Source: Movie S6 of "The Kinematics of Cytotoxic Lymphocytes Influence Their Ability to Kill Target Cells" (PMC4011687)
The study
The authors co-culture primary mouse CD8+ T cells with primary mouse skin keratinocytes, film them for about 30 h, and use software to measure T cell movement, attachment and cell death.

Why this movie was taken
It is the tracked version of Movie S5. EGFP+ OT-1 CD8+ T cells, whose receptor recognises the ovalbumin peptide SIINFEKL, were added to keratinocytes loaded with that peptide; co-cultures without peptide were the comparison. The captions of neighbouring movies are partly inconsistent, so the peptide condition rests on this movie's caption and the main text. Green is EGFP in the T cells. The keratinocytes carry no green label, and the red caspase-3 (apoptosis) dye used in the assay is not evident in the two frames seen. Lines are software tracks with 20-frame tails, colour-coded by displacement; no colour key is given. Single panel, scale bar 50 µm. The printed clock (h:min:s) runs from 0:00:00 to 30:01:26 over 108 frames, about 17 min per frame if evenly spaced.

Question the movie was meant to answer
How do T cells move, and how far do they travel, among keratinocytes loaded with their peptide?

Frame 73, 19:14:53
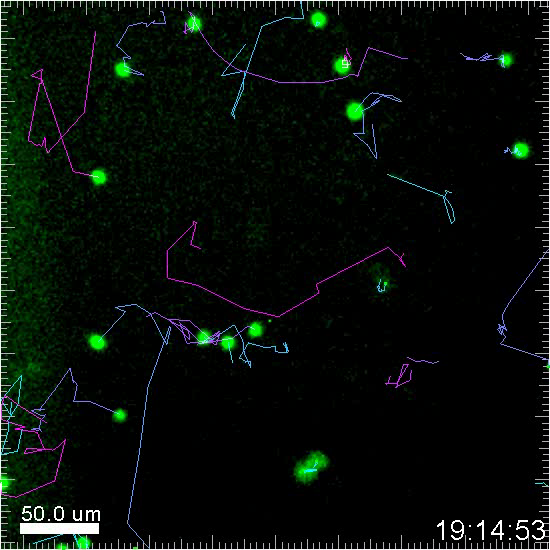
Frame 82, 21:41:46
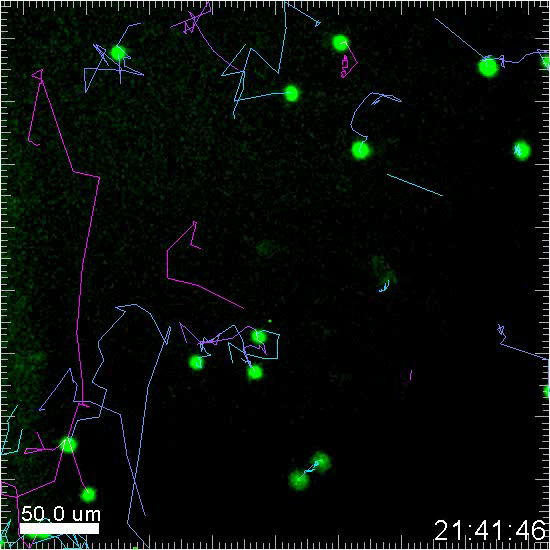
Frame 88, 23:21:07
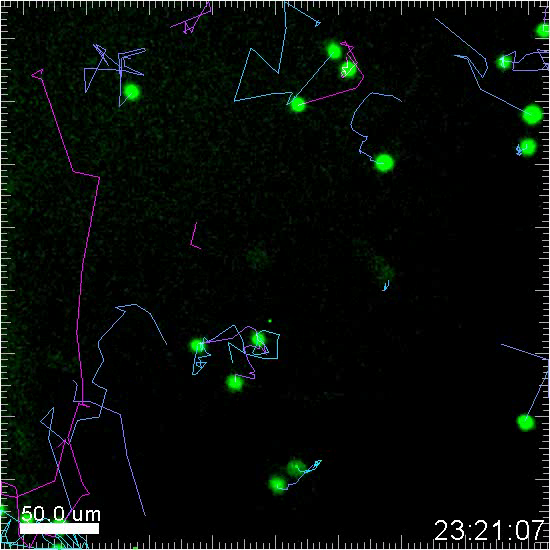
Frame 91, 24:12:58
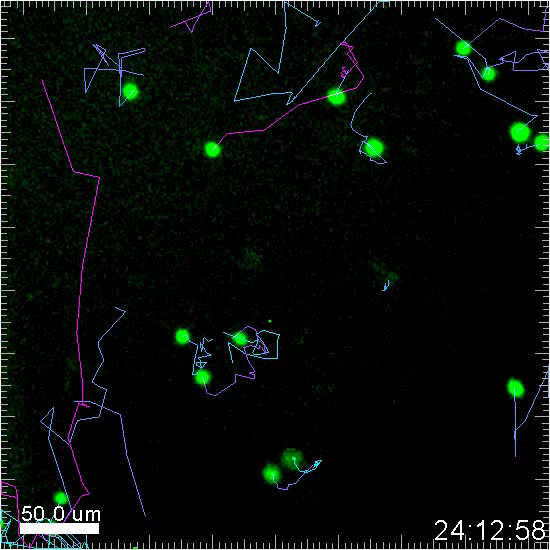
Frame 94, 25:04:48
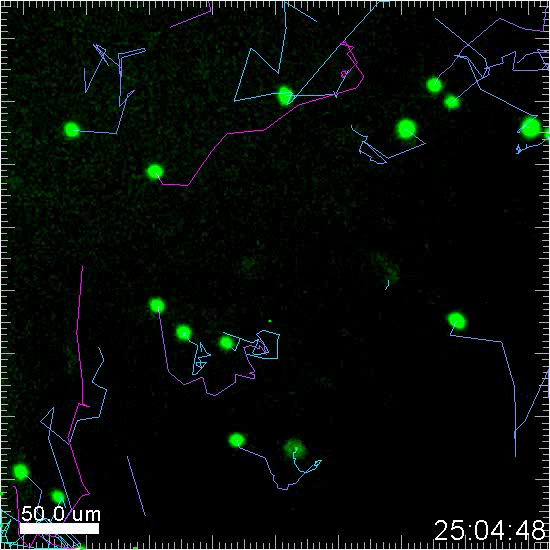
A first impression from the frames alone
T cells may stay for a similar two to three hours after the neighbouring target turns caspase-positive. Two sites give a similar sequence. At the top, the notes report a spindle-shaped keratinocyte gaining caspase signal after about 18:27 in the companion movie, and the long-held T cell shifts only after 20:53. Below, the keratinocyte turns positive at 21:09-21:26, and one T cell clearly leaves at 24:30-24:47. In other killing systems T cells usually detach soon after caspase activation in the target, so a lag of hours would be unusual. It could reflect slow keratinocyte death, persisting peptide-MHC and adhesion on the corpse, or coincidence. Two cases with uncertain contact are suggestive only.

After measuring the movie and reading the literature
Killer T cells show no shared post-kill wait
At two sites in one film, two of four nearby killer T cells moved away about three hours after a skin cell showed a death signal, but one of them was never proven to be touching it and the other two behaved differently, so no common waiting time is shown.

The test that would settle this could not be run. It needs many verified contacts with dying cells, compared with shuffled onset times; this field offers four T cells at two sites, and no inhibitor movie was supplied.

Killer T cells must let go of a dying target before attacking another. The first reader suggested that here they stay two to three hours after the keratinocyte's caspase signal appears. Movie S5 shows the same field with transmitted light and the caspase dye, so each site can be checked.

At the upper site, the spindle-shaped keratinocyte reddens from frame 70, 18:27. The slow T cell above it moves at most 5.7 µm per frame until frame 79, then jumps 14 µm against about 1 µm of drift. The timing is right, but the cell had been as slow for nine hours, and contact is not visible. A second T cell that did lie on the spindle moved off within about an hour, although it returned some five hours later.

At the lower site, the cell body reddens sharply and shrinks at frame 81, 21:26. Its two T cells, close or merged beforehand apart from one looser frame, come apart at frames 81-82. One waits by a neighbouring cell and leaves at 24:30-24:47, giving the reported three hours. The other never leaves and loses about half its green. The neighbour had been reddening since about 13 h, so the lag depends on the target chosen.

Thus two of four T cells moved at roughly the claimed time, and only one of three with visible contact. In both other movies examined closely, S1 and S8, the T cell stays and its green fades or vanishes. S1 cuts both ways: if apoptosis is dated to 14 h, as in the Methods, its T cell stays more than six hours; if to 21 h, as in Figure 2A, about two or more.

The source paper, the only one opened, states that T cells remain attached until killing, that attached effectors usually die with the target, and that caspase-3 inhibition leaves arrest time unchanged. I found no interval from caspase onset to departure in the text read or in Figures 2, 3, 5, 7 and 8; Figures 1, 4 and 6 were not viewed.

The movements and times are seen. A shared post-caspase hold is not supported, and no cause was tested. The split at target collapse is one event, sampled every 17 minutes, and may be mechanical. What is left as new is a single-cell anecdote.

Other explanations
1. A real hold of hours on dead keratinocytes (about 15%). For: T cells 1 and 3, S1 persistence, T cell 2's return. Against: T cell 2's early exit, the early loosening of T cell 3, no proven contact for T cell 1, no common duration.
2. T cells die on the target (about 60% for T cell 4 only). For: fading here and in S1, and the authors' own statement. Against: red signal in T cell 4 not resolved; it does not explain T cell 3, which stays bright.
3. Mechanical separation by the shrinking target (about 40% for the split, 1 event). For: same frame. Against: order not resolvable.
4. Stage or field drift. Against: about 1 µm at f79->80 versus 14.3 µm; pair separation is independent of drift. For: drift of several pixels at f73 and f83-85 makes single-frame steps there unsafe, including part of T cell 2's f72-73 move; its f74-78 positions stay below the spindle in the same images.
5. Display or compression artefact in the red. Against: rises are several times the baseline SD of about 1 and persist. For: merged, compressed colour could hide an earlier weak onset, which would lengthen lags.
6. Deaths unrelated to visible green T cells. For: the round cell that reddened at about f47-49 had no detected green T cell closer than about 44 µm in sampled frames f41-57; an earlier visitor was not excluded.

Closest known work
- PMC4011687 (opened; the only paper opened): same experiment. Same: prolonged attachment, effectors staying and dying with targets, arrest time unchanged by a caspase inhibitor. Differs: no onset-to-departure interval. What is left as new is only an anecdote: one T cell loosening at target collapse and leaving about 3 h later.
- PMC5520949 (abstract opening only): CTL and OVA-expressing skin cells, IFN-gamma and CTL motility during killing.
- PMC7614748 (abstract opening only): ectosome shedding terminates TCR signalling at the synapse, a possible route to disengagement.
- PMC5216932 (abstract opening only): NK cells killing adherent cancer targets, slow killing by FasL.
- From memory only, not verified: Jenkins and colleagues (2015) on caspase-dependent detachment; the id I tried was not in the open collection.

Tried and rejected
- Registration: whole-field and lower-cell windows used for short-range shifts only; the right-hand window jumped and was discarded.
- Automatic distance to red pixels was not used for the upper contact, since red debris and the T cell halo contaminate the mask; it read 0 µm at f73-79, which would favour contact if believed.
- The half-rise time for the left triangular cell (f73) was discarded because the rise is gradual from about f45.
- Automatic nearest-pair values of 4-6 µm after f81 (for example f85, f91) were double peaks on one cell; distances were recomputed between cells.
- Shuffled-onset test, living-neighbour comparison and caspase-inhibitor test: not run. Too few verified contacts, and no inhibitor movie was supplied.
- S8 lag not computed: no printed clock, uneven red background, contact partly through a small red body.
- Six searches found no measurement of this interval in keratinocytes; the search was limited to titles and abstracts.

